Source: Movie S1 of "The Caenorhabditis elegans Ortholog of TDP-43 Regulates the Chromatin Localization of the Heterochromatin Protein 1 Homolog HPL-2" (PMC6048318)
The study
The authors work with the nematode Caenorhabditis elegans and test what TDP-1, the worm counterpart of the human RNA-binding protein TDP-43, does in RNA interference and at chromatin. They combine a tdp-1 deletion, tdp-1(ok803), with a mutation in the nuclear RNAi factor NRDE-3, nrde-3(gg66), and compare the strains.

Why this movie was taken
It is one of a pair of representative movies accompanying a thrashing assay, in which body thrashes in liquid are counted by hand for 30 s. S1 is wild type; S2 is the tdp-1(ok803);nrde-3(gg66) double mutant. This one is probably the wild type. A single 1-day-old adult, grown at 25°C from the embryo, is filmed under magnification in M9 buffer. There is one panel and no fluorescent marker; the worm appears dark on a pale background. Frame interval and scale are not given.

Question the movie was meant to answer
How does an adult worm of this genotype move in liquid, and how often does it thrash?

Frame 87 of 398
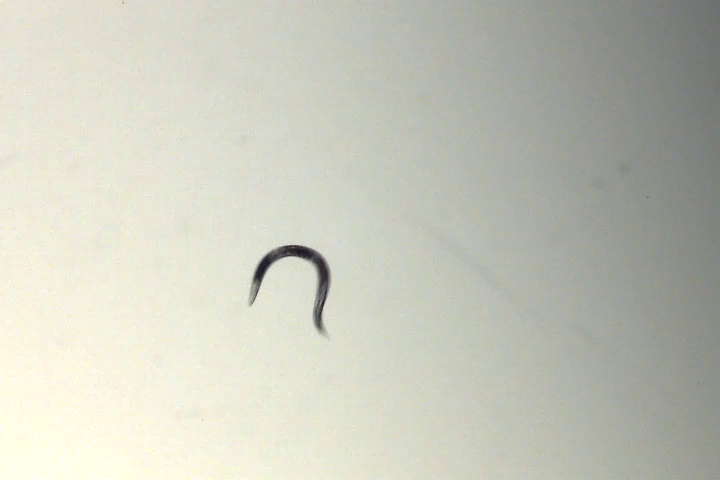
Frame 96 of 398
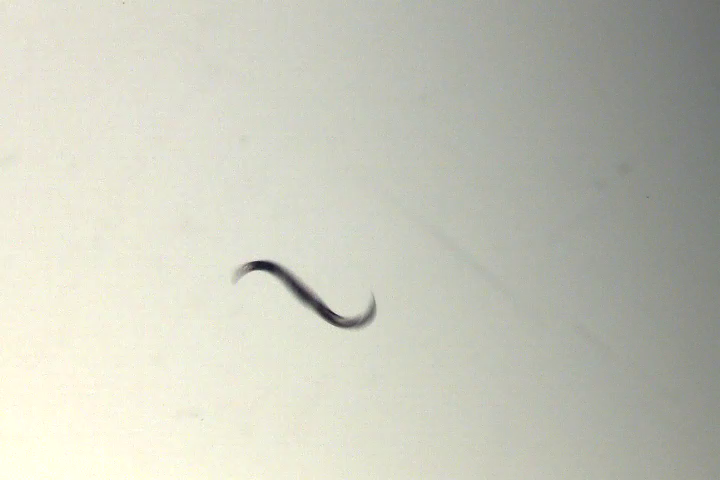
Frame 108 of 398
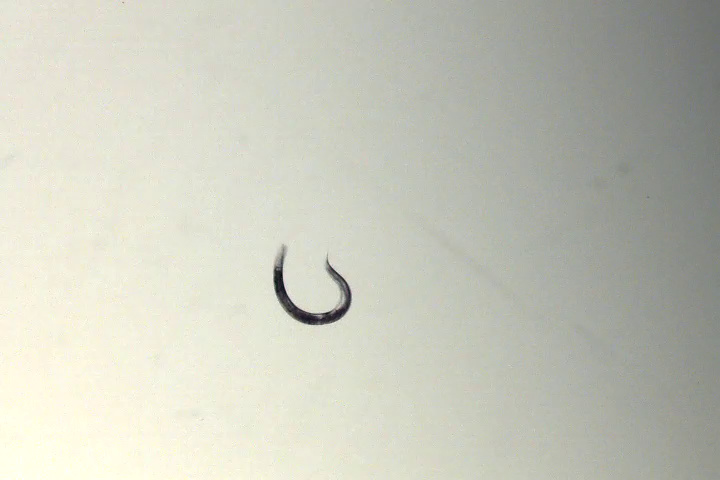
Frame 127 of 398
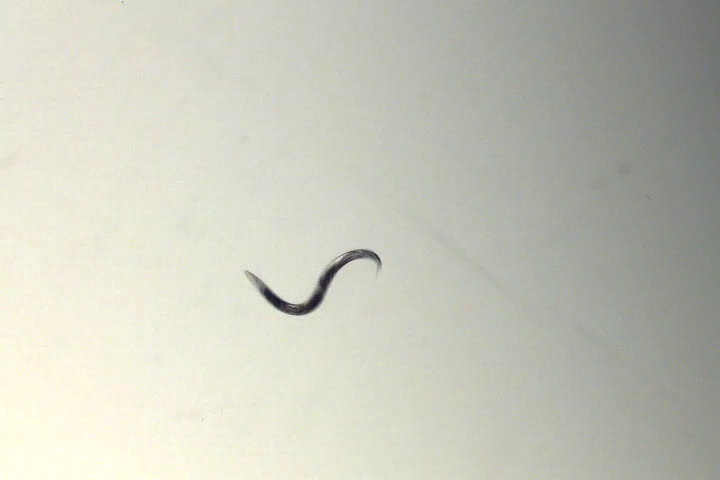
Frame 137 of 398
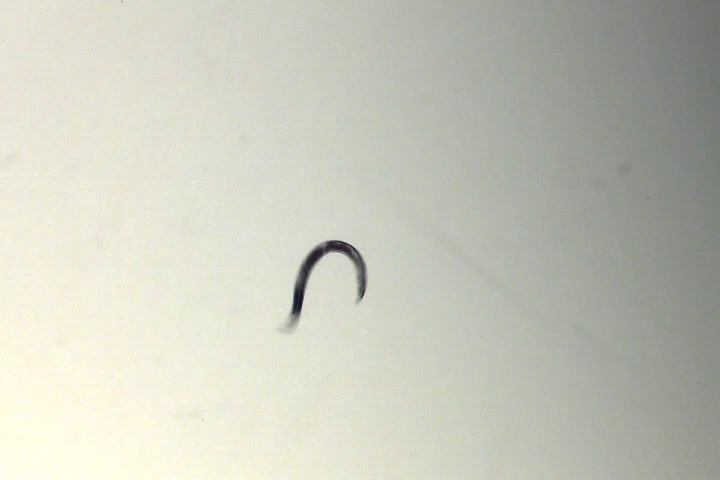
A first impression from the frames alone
The side that fails in head-led strokes bends the whole body deeply when the stroke starts at the tail. Seen: tail-started bends cross the body on both sides. At 103-114 the trunk forms a nearly closed C, head and tail tips close together, on the side opposite to every head-led coil. In head-led swimming, bends to that same side mostly fade near the midbody (216-239, 261-273, 354-363). This qualifies the summary, which stresses that deep closure favours one side. Inference: muscle on the weaker side can contract along the trunk and the other side can be released, so a fixed loss of muscle strength or of GABAergic release is a poor explanation. The asymmetry more likely lies in head drive, a steering bias, or forward relay through B-type motor neurons, while relay during backward swimming through A-type neurons is intact. Few strokes are available, and undetected body roll could confuse the sides.

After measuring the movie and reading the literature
Worm's tail unbends only when it reverses
In one filmed worm the rear half stays curled to one side while waves start at the head, so 5 of 6 bends to the other side fade by mid-body, but in its one full reversal a single wave starting at the tail bent the whole body deeply to that other side.

First, the limits: one worm, one reversal, genotype inferred, dorsal and ventral not identified, and no test of any cell class is possible from this film.

The first reader saw that bends to one side fade in head-led swimming, yet cross the body when the stroke starts at the tail. Head-to-tail curvature maps confirm the picture. Six head-led bends to the weak side begin at the head with peaks of -3 to -8 radians per body length. Three are still clear at s 0.4-0.5 and one at s 0.5-0.6, the last, which the file cuts off. From frame 80 a bend to the same side starts at the tail at -10.5 and reaches the head at frame 133 at -7.2. Wave order and backward drift mark this as a reversal. A second tail-led bend stopped near s 0.6 when the head coiled, so the full crossing is 1 of 2. Head and tail were not swapped.

The maps add something that the stills hide. Head-led, the posterior third is held bent to the coil side (mean +5.0 at s 0.7-0.8, s.d. 2.1). In the reversal this hold vanishes (mean -1.3, s.d. 5.3). The weak-side bend may therefore be lost partly because it meets a steady opposite flexion and a poorly travelling wave, rather than because one side's relay has failed. The failure is not total: the summed trunk bend still reaches -81 degrees head-led at 317-398, against -192 in the bout. Fixed weak-side weakness is a poor explanation. So is head bias alone, since the head swings to the weak side in all six and the offset is greatest at the tail. Faulty B-type and intact A-type relay fits, but so do AS neurons or a state-dependent change in inhibition.

In the one other movie both signs of bend reach the tail (mean +1.2), though that worm too coils mostly to one side and shows no resolved reversal. The main worm cycles about 20 times per 30 s, the other 31-48, against about 19 for the double mutant and 50 for wild type in Fig. 3E. The main movie is probably the double mutant.

The paper reports only uncoordinated movement and reduced thrashing. The nearest work opened shows separate forward and backward oscillators, with strong backward bending after B-type loss; AS loss gives one-sided tone with wave failure; reversal then tight coil resembles an omega turn. What is left as new is a one-sided posterior hold in one worm. Next: curvature maps of many double and single mutants, vulva side marked, in both directions.

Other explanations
1) One-sided failure of forward relay through B-type neurons (first reader). For: weak-side head bends are made and then lost, and one full tail-led wave passes. Against: coil-side waves are also weakly modulated in the posterior, where a steady offset hides weak-side bends; 1 of 2 tail-led bends did not cross. Untested at the cell level. About 20%; overlaps with the best explanation.
2) A passing change of posterior tone that happened to coincide with the one reversal. For: n = 1 bout. Against: hold present in head-led segments before and after it. About 10%.
3) Head-drive or steering bias alone. Against: the head reaches -3 to -8 on the weak side in 6 of 6, and the offset is largest at the tail (+7.1 at s 0.8-0.9, about +2 near the head). About 4%.
4) Fixed weak-side muscle weakness or fixed failure to release. Against: -7 to -10.5 along the trunk in the bout. Under 4% as sole cause; a state-dependent change in GABA release is not excluded.
5) Body roll swapping the sides. A pale mid-body spot lies on different edges in different frames, which speaks for possible roll, and I could not fix dorsal and ventral. Against: the hold keeps the same sign before and after the bout, and the bout has bends of both signs. About 7%.
6) Normal reversal followed by an omega-like coil (PMC3614513): probably explains the sequence at 80-205, not the posterior hold.
7) Fit or head-tail error: very unlikely.

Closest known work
NEAREST OPENED: PMC5780044 (passages read). Forward and backward locomotion have different oscillators; without premotor interneurons and B-type neurons worms reverse with robust deep bends while going forward the body passively follows the head. Same: poor forward propagation with a strong backward wave. LEFT AS NEW: the one-sided posterior hold in head-led swimming, in one worm that is probably tdp-1;nrde-3.
PMC6173582 (passages read): inhibiting or ablating AS neurons gives ventral bias and blocks the wave. Same: one-sided tone plus a failed wave. Differs: AS activity is linked to both directions.
PMC3614513 (passages read): long reversals end in a tight ventral omega turn. Same: reversal then one-sided coil.
PMC10163325 (passages read): neuronal human TDP-43 overexpression gives reduced thrashing and coiling. Differs: gain of TDP-43, no side or direction.
PMC7986531 (passages read): GABA and fast alternation; not a match.
Memory only, untested: vab-7 mutants are remembered as failing to send waves to the tail going forward but reversing normally. Two searches did not bring up that paper.

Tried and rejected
A first track swapped head and tail after the coil at about frame 315; redone in segments anchored on the pale head and checked by darkness. Plain skeletons failed in coils. Fixing dorsal and ventral from the pale spot failed. Wave lags in 210-283 and 317-398 came out with the wrong sign and were set aside as aliased; this is a judgement. In the other movie 6 of 13 chunks were flipped so that waves run head to tail; after this the body advances head-first in all 13, but its all-forward reading is partly assumed and it was not checked by head darkness. Four short chunks gave no lag and one only a limit value there. Its fits are also poorer in blur (95th percentile error 0.45). Two searches for vab-7 found nothing relevant.

